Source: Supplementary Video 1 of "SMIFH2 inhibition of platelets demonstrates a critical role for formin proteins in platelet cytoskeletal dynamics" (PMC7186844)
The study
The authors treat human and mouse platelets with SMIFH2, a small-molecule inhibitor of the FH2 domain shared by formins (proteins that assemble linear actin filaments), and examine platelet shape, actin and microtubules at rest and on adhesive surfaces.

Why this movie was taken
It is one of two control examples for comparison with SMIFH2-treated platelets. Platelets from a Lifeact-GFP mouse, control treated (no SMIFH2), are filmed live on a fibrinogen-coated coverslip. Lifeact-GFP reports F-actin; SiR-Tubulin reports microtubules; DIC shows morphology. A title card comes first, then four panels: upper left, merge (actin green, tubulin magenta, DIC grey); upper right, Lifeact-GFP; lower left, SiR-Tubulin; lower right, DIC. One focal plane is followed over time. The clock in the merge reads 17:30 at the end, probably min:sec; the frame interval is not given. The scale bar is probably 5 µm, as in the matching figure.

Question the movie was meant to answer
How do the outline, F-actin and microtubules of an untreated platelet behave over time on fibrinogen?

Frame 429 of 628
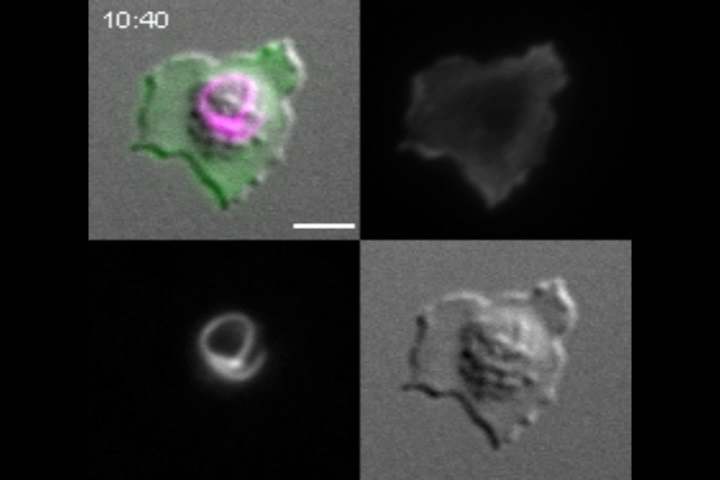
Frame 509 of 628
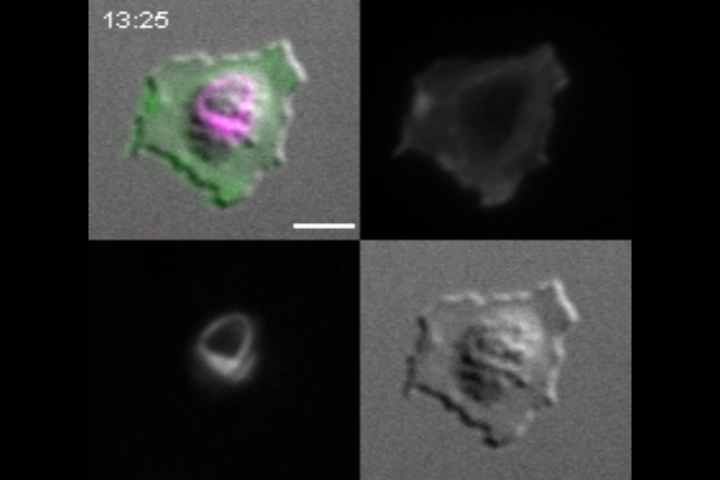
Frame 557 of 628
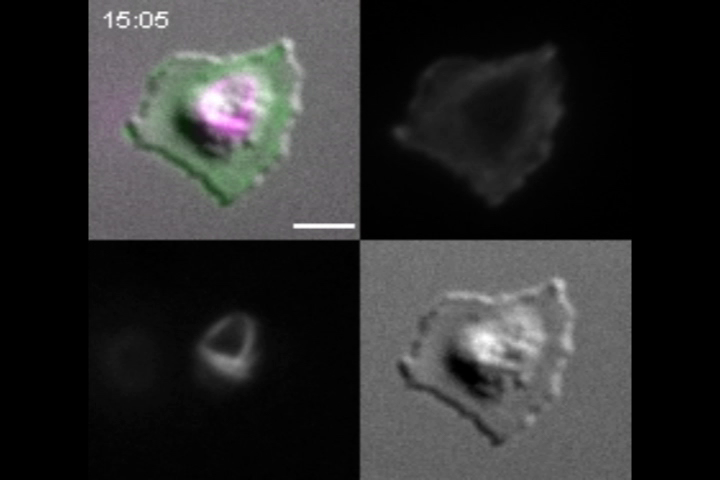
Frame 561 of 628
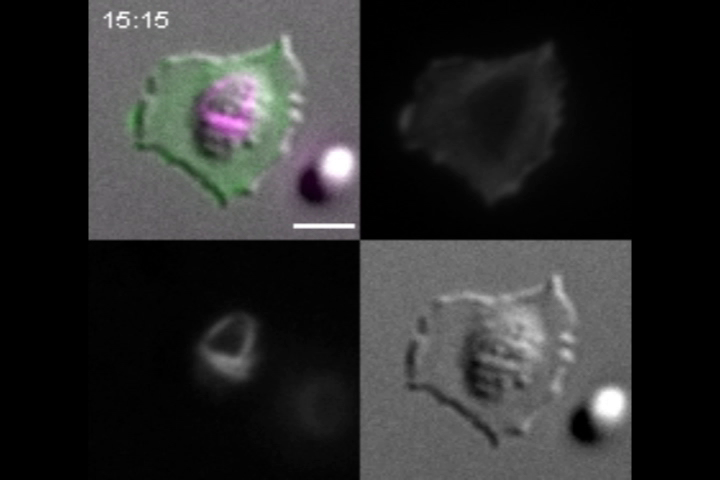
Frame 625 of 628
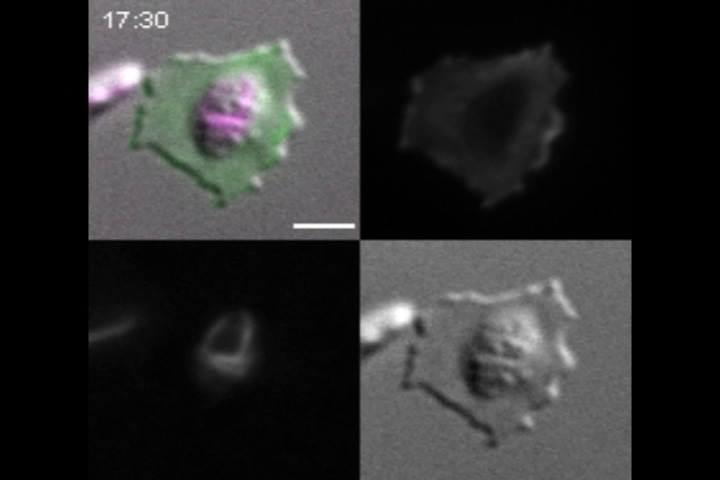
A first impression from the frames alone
An actin patch runs along the edge into a corner, becomes a spike, then runs back. Seen: Lifeact signal lies on this flank at 14:20, is concentrated in a pointed spike at the corner at 15:00-15:05, and forms a crescent back up the flank at 15:15 while the corner broadens. By 15:35 the crescent is weaker and farther along. Other patches cross the neighbouring border at 12:15-13:05 and 13:55-14:15. Inference: this fits an excitable front of F-actin assembly that is reflected or restarted at an adhesion-rich corner. A membrane fold sliding in both directions is the main alternative. Reversal at a corner is more specific than ordinary edge turnover.

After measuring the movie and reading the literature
Actin patch reverses at a platelet's corner
In one mouse platelet spreading on fibrinogen, a bright actin-rich piece of the cell edge slid about 3.4 µm into a pointed corner, became a short spike there for about 10 to 15 seconds, then slid back the way it came at nearly the same speed.

Said first: the tests that would separate an assembly front from a membrane fold, or show that a corner causes the turn, need a membrane dye, an adhesion marker or Arp2/3 inhibition, none present in these movies. The one corner test possible here did not support it: of 6 scored reversals, 3 were at corners, where about 1.5 are expected by chance (P about 0.18, by hand).

A platelet flattened on fibrinogen is polygonal, and its borders carry bright F-actin patches that come, go and slide. The first reader reported one patch that ran into a corner, became a spike and ran back. That event is real. With frames reduced to true 5 s time points, one patch can be followed without a gap from 14:10 to 15:50. It covered 3.4 µm inward at 0.138 µm/s, stood at the corner from 14:50 to 15:00, and returned at 0.126 µm/s until it faded about 4.4 µm away. It stayed at least 1.9 times the local median through the turn, and the cell body did not drift. DIC shows a short edge segment making the same trip: it points outward at the corner, then swings up into the flank. Its V-shaped path was the strongest on the perimeter, 2.79 against a time-shuffled 99% limit of 2.00.

This is 1 clear corner event in 1 platelet, with 2 weaker ones at its corners (2.50 and a marginal 2.02). Of 3 other movies opened, only 1 could be tested; there one patch shuttled from a corner to a neighbouring spike and back, judged by eye. Both SMIFH2 movies lack lamellipodia. A generic tracker did no better than shuffled data (13 against 11.8), and pass-through scores were also high near this corner, so no reflection rate is claimed.

Seen: motion, spike and reversal. The best reading is a travelling F-actin-rich protrusion or ruffle; local assembly is inferred, and excitability and adhesion are untested. A sliding fold stays open for the brightness, and a sideways-sweeping spike for the turn.

The source paper does not mention this in the passages read, and Figure 3A, apparently this platelet, skips these times. The phenomenon is largely known: in thrombin-treated human platelets, lamellipodium waves move along the edge and sometimes change direction (PMC5500533). Glioma F-actin assemblies travel along edges to corners (PMC13400641). What is left is a single well-resolved case, in mouse, with live F-actin, no stated thrombin and a faster speed.

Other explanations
These overlap and do not sum to one.
1. Passive membrane fold sliding both ways, bright because thicker. For: widefield imaging; the DIC feature follows the patch. Against: the outline advances as a spike at the patch. The deciding Lifeact-to-membrane ratio cannot be measured. About 0.35 as the account of the brightness.
2. A filopodium-like spike sweeping sideways about its base. For: at 14:50-15:10 the DIC spike swings from down-left to up-left and lies into the flank. Against: the patch travels several µm along the edge before and after. About 0.3 as the mechanism of the turn.
3. Two unrelated bursts. Against: no dark interval, peak at least 1.9 times the median through the turn, V score 2.79 against 2.00. About 0.08. A restart from the same still-bright spot cannot be separated from reflection.
4. Reversal anywhere on the edge, with corners not special. For: 3 of 6 supra-threshold Vs were off corners. About 0.5; not excluded.
5. Drift, focus or encoding artefact. Against: drift of 0.3 px or less, duplicates removed, other borders behave differently at the same time. Below 0.02.

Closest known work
Nearest: PMC5500533 (opened in passages). Scanning ion conductance microscopy of thrombin-treated human platelets: lamellipodium waves run along the edge at 30-100 nm/s (mean 50), 'sporadically changed their direction' (their Supplementary Fig. 1c, not viewed), and small protrusions sometimes arise from a disappearing wave; cytochalasin D reduced activity. Same: lateral edge wave in a platelet, reversal. Left as new: mouse, fibrinogen with no stated thrombin, live F-actin, about 130 nm/s, and 1 clear reversal at a corner spike. That paper says fibrinogen contact alone did not induce such dynamics, measured after spreading is complete (about 20 min); this platelet is at 14-15 min, so the two do not directly conflict.
PMC13400641 (opened in passages): in U251 cells F-actin assemblies travel along the lateral edge of triangular cells and accumulate at corners. Same: travel to a corner. Differs: glioma, trapping rather than return in the passages read.
PMC2910478 (abstract only): lateral filopodia.
PMC3206032 and PMC11378572 (abstracts only): adhesive ventral actin waves; formin and Arp2/3 waves. Related mechanism, not edge reversal.

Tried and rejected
Against the reading: (a) a generic peak tracker found 13 mobile tracks against a shuffled mean of 11.8 (maximum 20), so its counts carry no evidence, and it split the focal event into two tracks. (b) 3 of 6 supra-threshold Vs were not at corners. (c) Pass-through scores also exceeded their shuffled 99% limit of 1.82 at many places, including near this corner (2.51 at 15:05, 2.26 at 14:40), probably partly from the same arms, so no rate of reflect versus pass is claimed. (d) The bottom-corner V (2.02) is marginal. (e) Lifeact-radius correlation is partly circular.
Also: a first kymograph of Video 2 used a wrong centre and was redone. A wave near this corner at about 12:00 was too weak to claim. Not run: a V score on DIC alone, and a count of all corner arrivals by outcome.

